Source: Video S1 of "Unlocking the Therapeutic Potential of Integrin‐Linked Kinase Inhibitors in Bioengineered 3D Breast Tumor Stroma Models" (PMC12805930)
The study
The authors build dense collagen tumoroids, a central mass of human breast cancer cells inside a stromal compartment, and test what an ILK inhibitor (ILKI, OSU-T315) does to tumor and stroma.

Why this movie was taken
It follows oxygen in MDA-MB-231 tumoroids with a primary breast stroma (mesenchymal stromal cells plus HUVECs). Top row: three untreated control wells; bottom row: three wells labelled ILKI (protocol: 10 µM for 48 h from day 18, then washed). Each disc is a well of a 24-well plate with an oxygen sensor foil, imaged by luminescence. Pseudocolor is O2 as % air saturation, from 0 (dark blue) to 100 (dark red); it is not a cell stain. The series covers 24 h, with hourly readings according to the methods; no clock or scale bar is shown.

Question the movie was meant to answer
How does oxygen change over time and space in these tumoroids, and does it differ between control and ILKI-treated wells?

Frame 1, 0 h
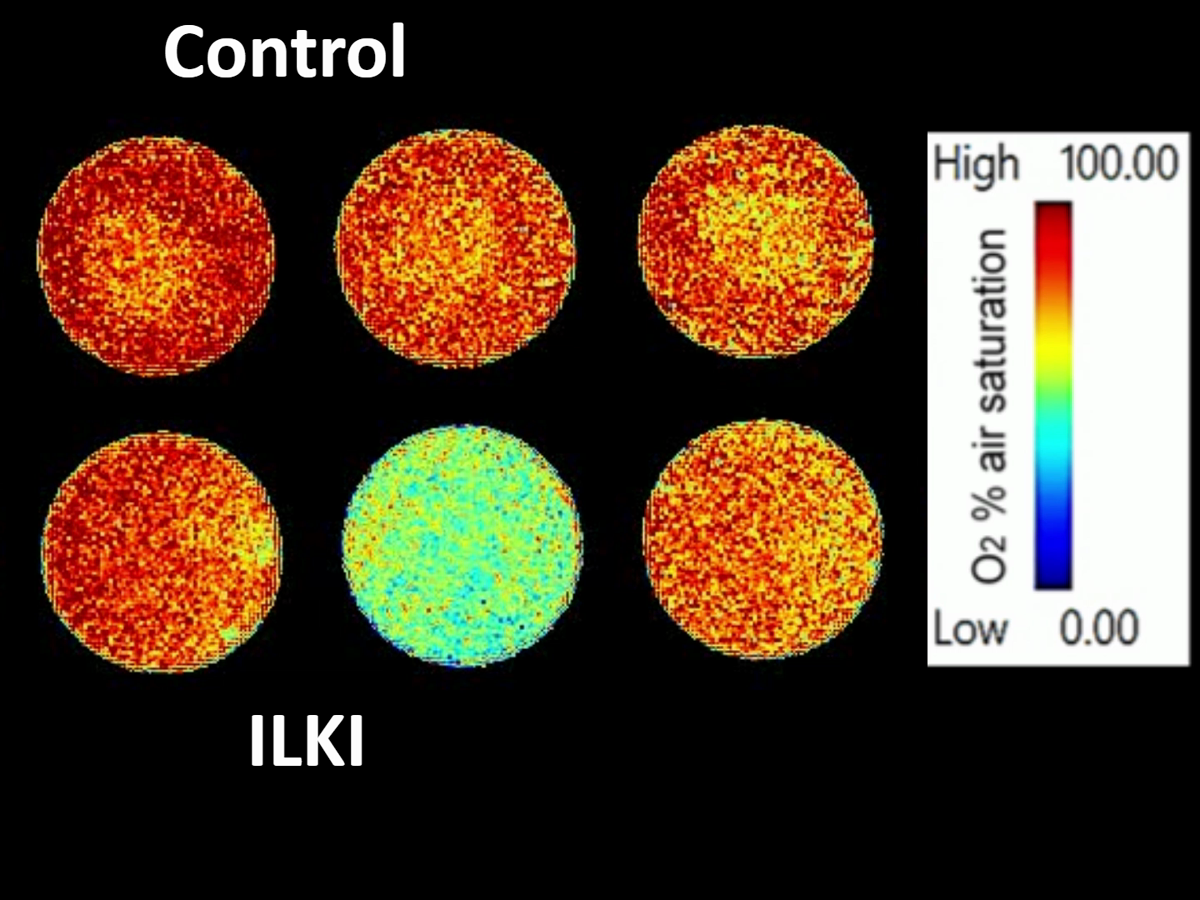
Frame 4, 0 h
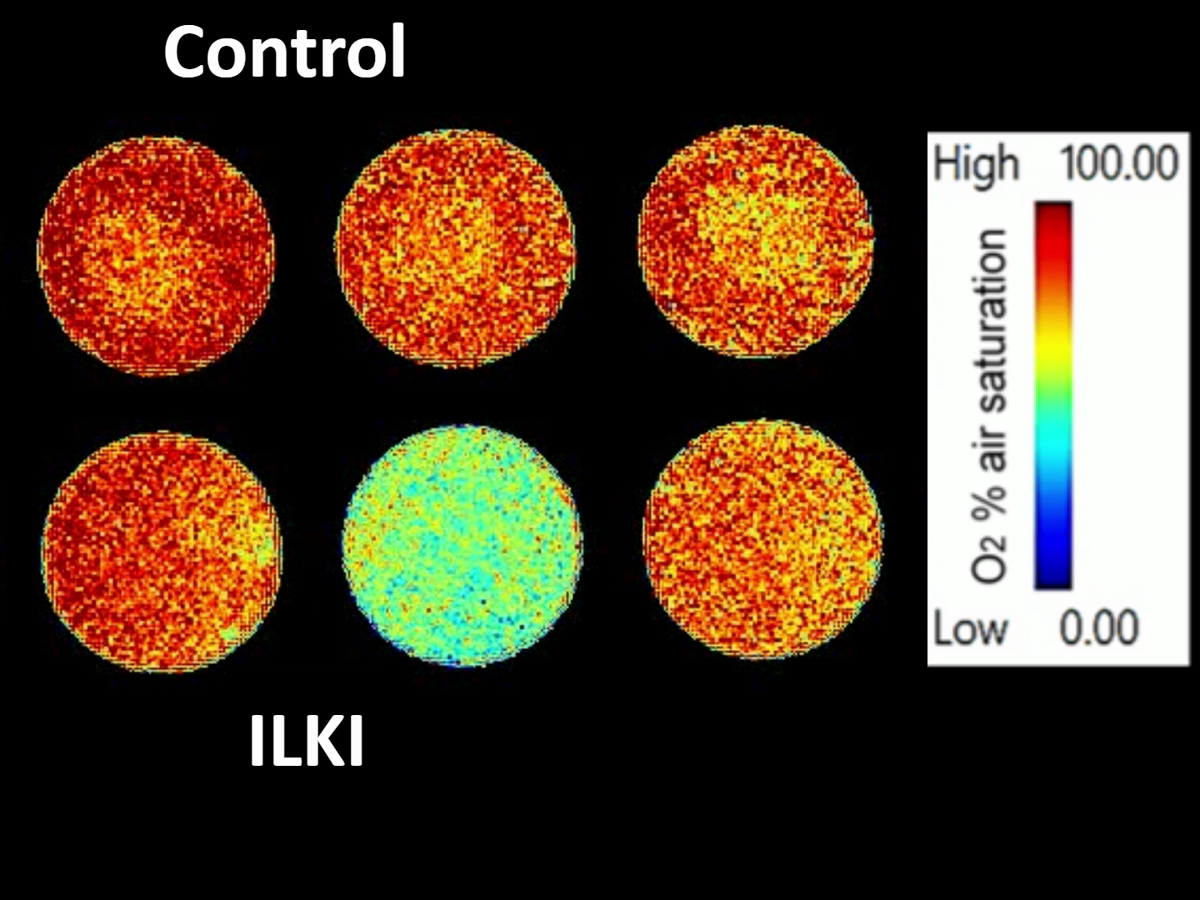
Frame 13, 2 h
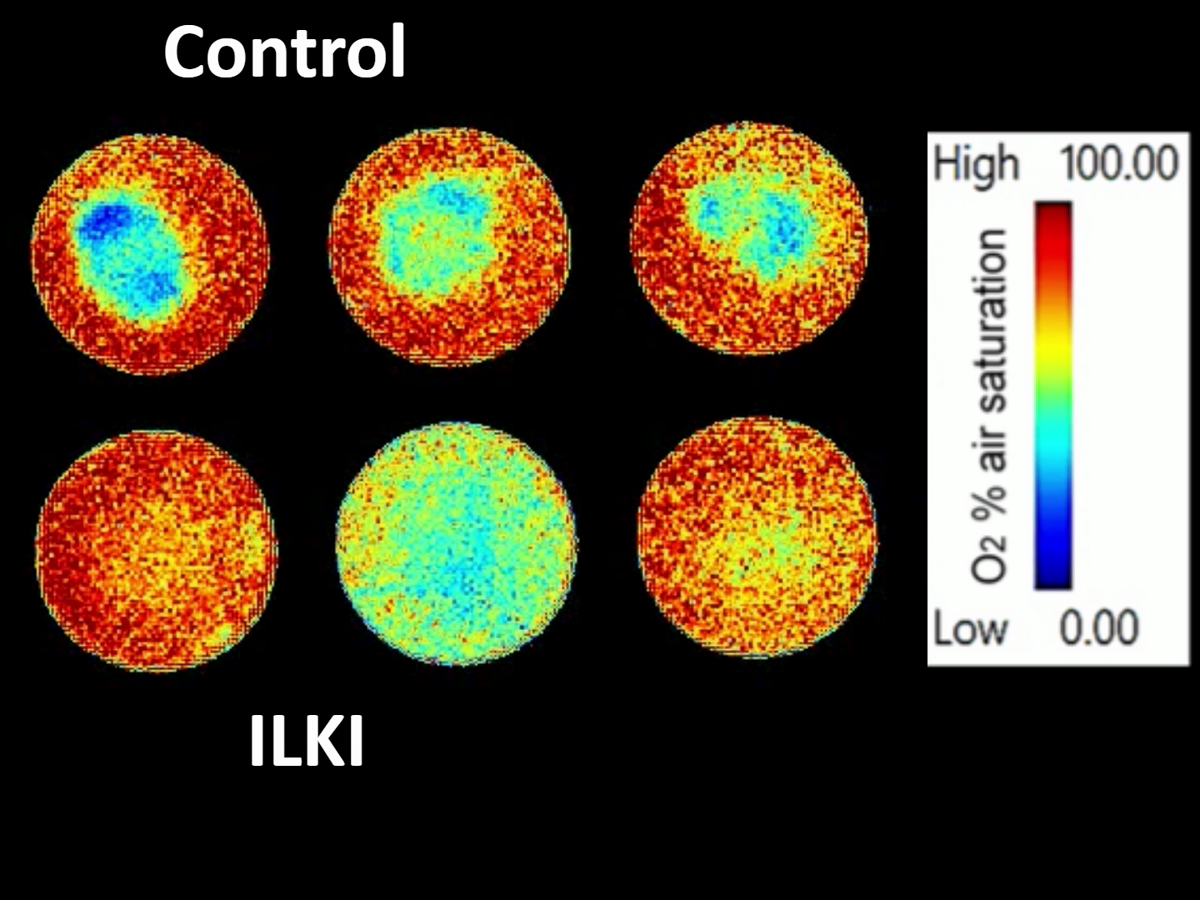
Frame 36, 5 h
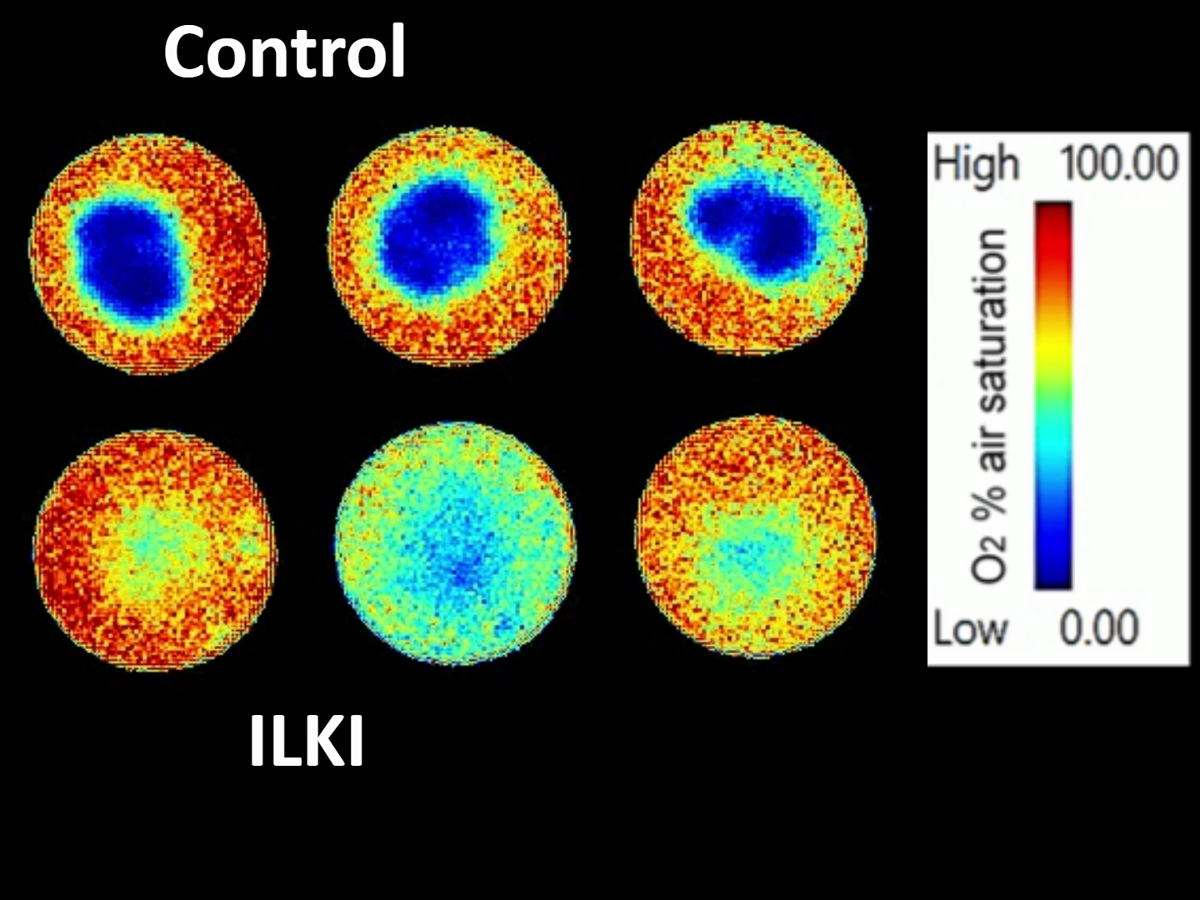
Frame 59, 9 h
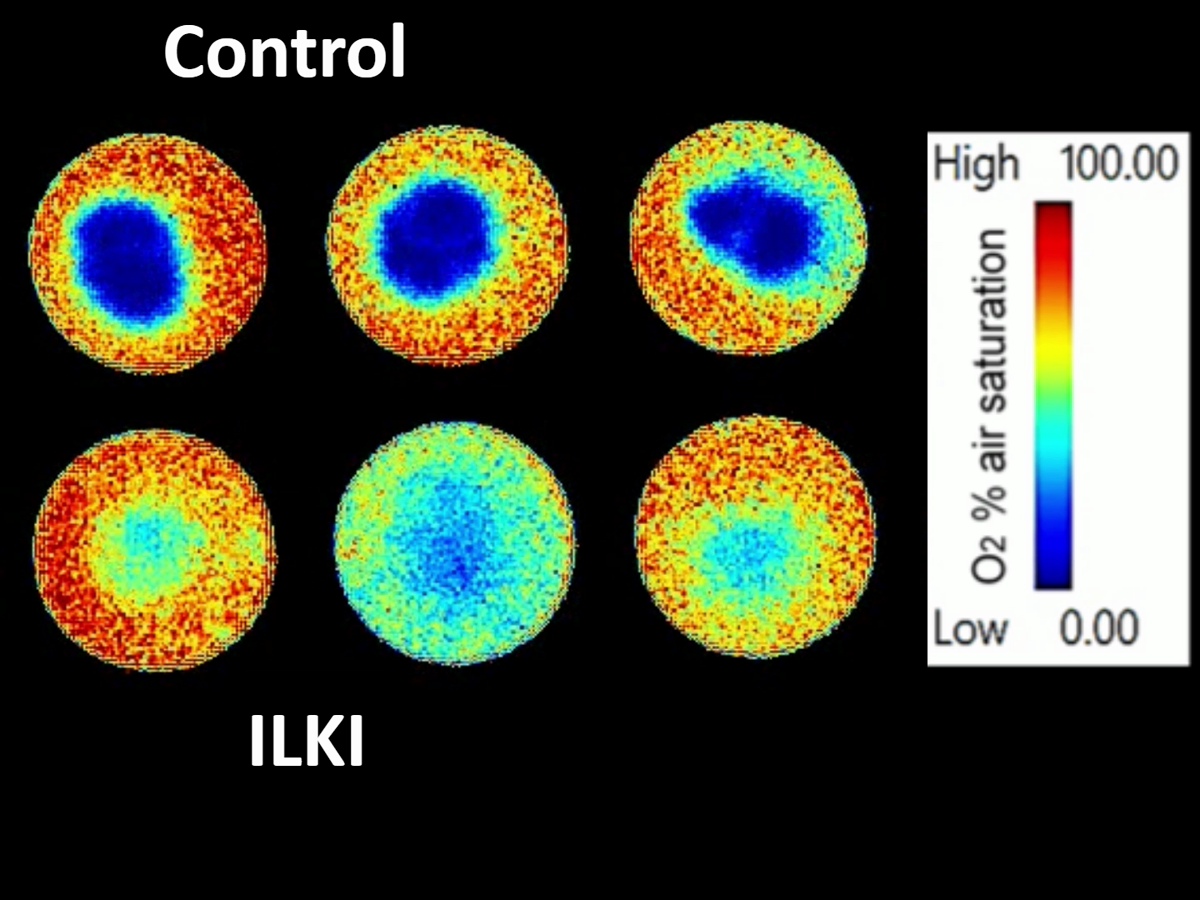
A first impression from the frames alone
Control drawdown starts at eccentric foci, with the middle of the mass lagging. Seen: at 2-3 h the lowest oxygen lies toward the ends or one edge of the central zone, two foci in the first and third controls and one in the second; the tissue between them catches up by about 5-9 h. Established: a uniform disc-shaped sink supplied from its surroundings should be lowest near its middle. Inference: respiring capacity is uneven, perhaps a more viable or denser margin around a long-hypoxic, quiescent or partly dead core, or fused colonies. Uneven contact with the foil is the main alternative. The end-point anoxic map hides this pattern completely, so the early transient carries information that the steady state loses.

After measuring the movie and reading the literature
Tumor discs lose oxygen first at off-centre spots
In three of three untreated tumor discs in this movie, oxygen fell first at one or two off-centre spots while tissue between or beside them lagged by about one to three hours; why is untested, but uneven amounts of oxygen-using tissue, from cells or from disc shape, fit best.

The tests that would settle the cause, a cell map of these wells or reseating them on the sensor, cannot be done from the movies. What can be shown is the pattern. In three of three untreated discs, oxygen falls first off-centre. Two of the three have two clear foci: in one, 18 and 28% with 45% between them; in another, 32 and 39% with 52% between. The third has one strong focus, 35% against 55%, and a second that fades into noise an hour later. Equally smoothed starting maps vary by 2.5-3 points. By about 4 h two discs are near zero throughout, while the third keeps a faint ridge.

The timing needs correction. The file holds 15 images, and their mean oxygen tracks the paper's hourly curve for lung-fibroblast stroma. The foci therefore probably appear at 1-2 h. The wells match Fig 6d rather than Fig 5d by eye, so the two videos seem swapped against their captions.

Several measurements narrow the claim. The pattern is not a margin that leads a core: the innermost tissue lags in two of three discs at 1 h, by 4-6 points, and in one at 2 h. Minima drift inward by up to 1.5 mm. Two of three treated wells in this movie are also off-centre at 1 h by about 10 points. In the second movie, two of six wells show clear paired foci, which return in broadly the same areas after a brief oxygen rise, though one pair wanders by about 1.6 mm; two control wells have a single minimum. Clear pairs thus occur in 4 of 12 wells.

A simple model with assumed parameters says that a uniform disc should be lowest at its centre. Doubling demand in the outer part reverses this by about 10 points, less than the largest dips measured. A sealed gap under the centre has the right sign at 1 h but reverses by 2 h; bubbles and one-sided leaks were not modelled. Uneven demand per area is the best inference. Cells and disc thickness or folding are about equally likely as its source. A dead core is unlikely: controls were scored about 99% live.

The paper averages whole masses at steady state and does not report the pattern. The nearest paper I opened shows cancer cells and hypoxia marker at the edge of a similar dense mass, but with point probes and no map. What is left as new is the map of early off-centre drawdown. It is real, modest, and of unknown cause.

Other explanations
1. Uneven thickness, folding or tilt of the transferred disc (about 35%, a form of uneven demand per area). For: the mass is cast and compressed apart, then laid between stromal layers and compressed again; two-ended and lobed shapes suit it. Against: no direct evidence; thickness not measured.
2. Uneven gap to the foil or trapped fluid (about 25%). For: a sealed 1 mm gap under the centre did give the right sign at 1 h (52.8 vs 48.8). Against: it reversed by 2 h (12.7 vs 16.9), while wells still show lags of 6-22 points; a uniform 0.5 mm film gave a central minimum. Local bubbles and one-sided leaks were not modelled and are not excluded.
3. Dead or quiescent core (under 10%; a special case of uneven cell activity). For: Fig 2.2D shows dark holes in an MDA-MB-231 mass with acellular stroma. Against: about 99% live controls, weak or absent core-margin difference.
4. Noise, colour decoding or fixed sensor defect (under 5%). Against: no matching foci in the starting maps, dips of 3.5-10 SD.

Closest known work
Nearest, PMC3711238 (opened at passages): HT29 dense collagen mass. Same: cells accumulate at the mass edge, pimonidazole marks those edges, core oxygen collapses in 4-5 h. Differs: colorectal cells, point probes that found the core lower than the interface, no map. Left as new: a map of off-centre early drawdown within breast tumor masses.
PMC12801187 (opened at passages): same laboratory, foil and hourly protocol; whole-mass averages in the passages read; figures and videos not viewed.
PMC10882065 (opened at passages): foil detects separate tumor spheroids in collagen by consumption and warns about adhesion on uneven tissue.
PMC5343474 (opened at passages): related tumouroids; no oxygen foci in passages read.
PMC9953023 (text searched, no match). PMC13269511, PMC8188180, PMC7313265: not opened, abstract openings only.

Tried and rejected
Noise and fixed blemish: rejected. Margin-first ring: rejected by depth quartiles. Absence in ILKI wells: rejected, since I2 and I3 are eccentric at 1 h. The claim that the end state hides the pattern completely holds for C1 and C2 but not everywhere: S2 B2 keeps a separate second minimum at frame 92 and a merged, two-lobed one at frame 170 (by eye). First diffusion model used demand too low to reach anoxia; rerun with stronger demand and, in most runs, an assumed 1 h activation lag. Literature searches gave no direct match.

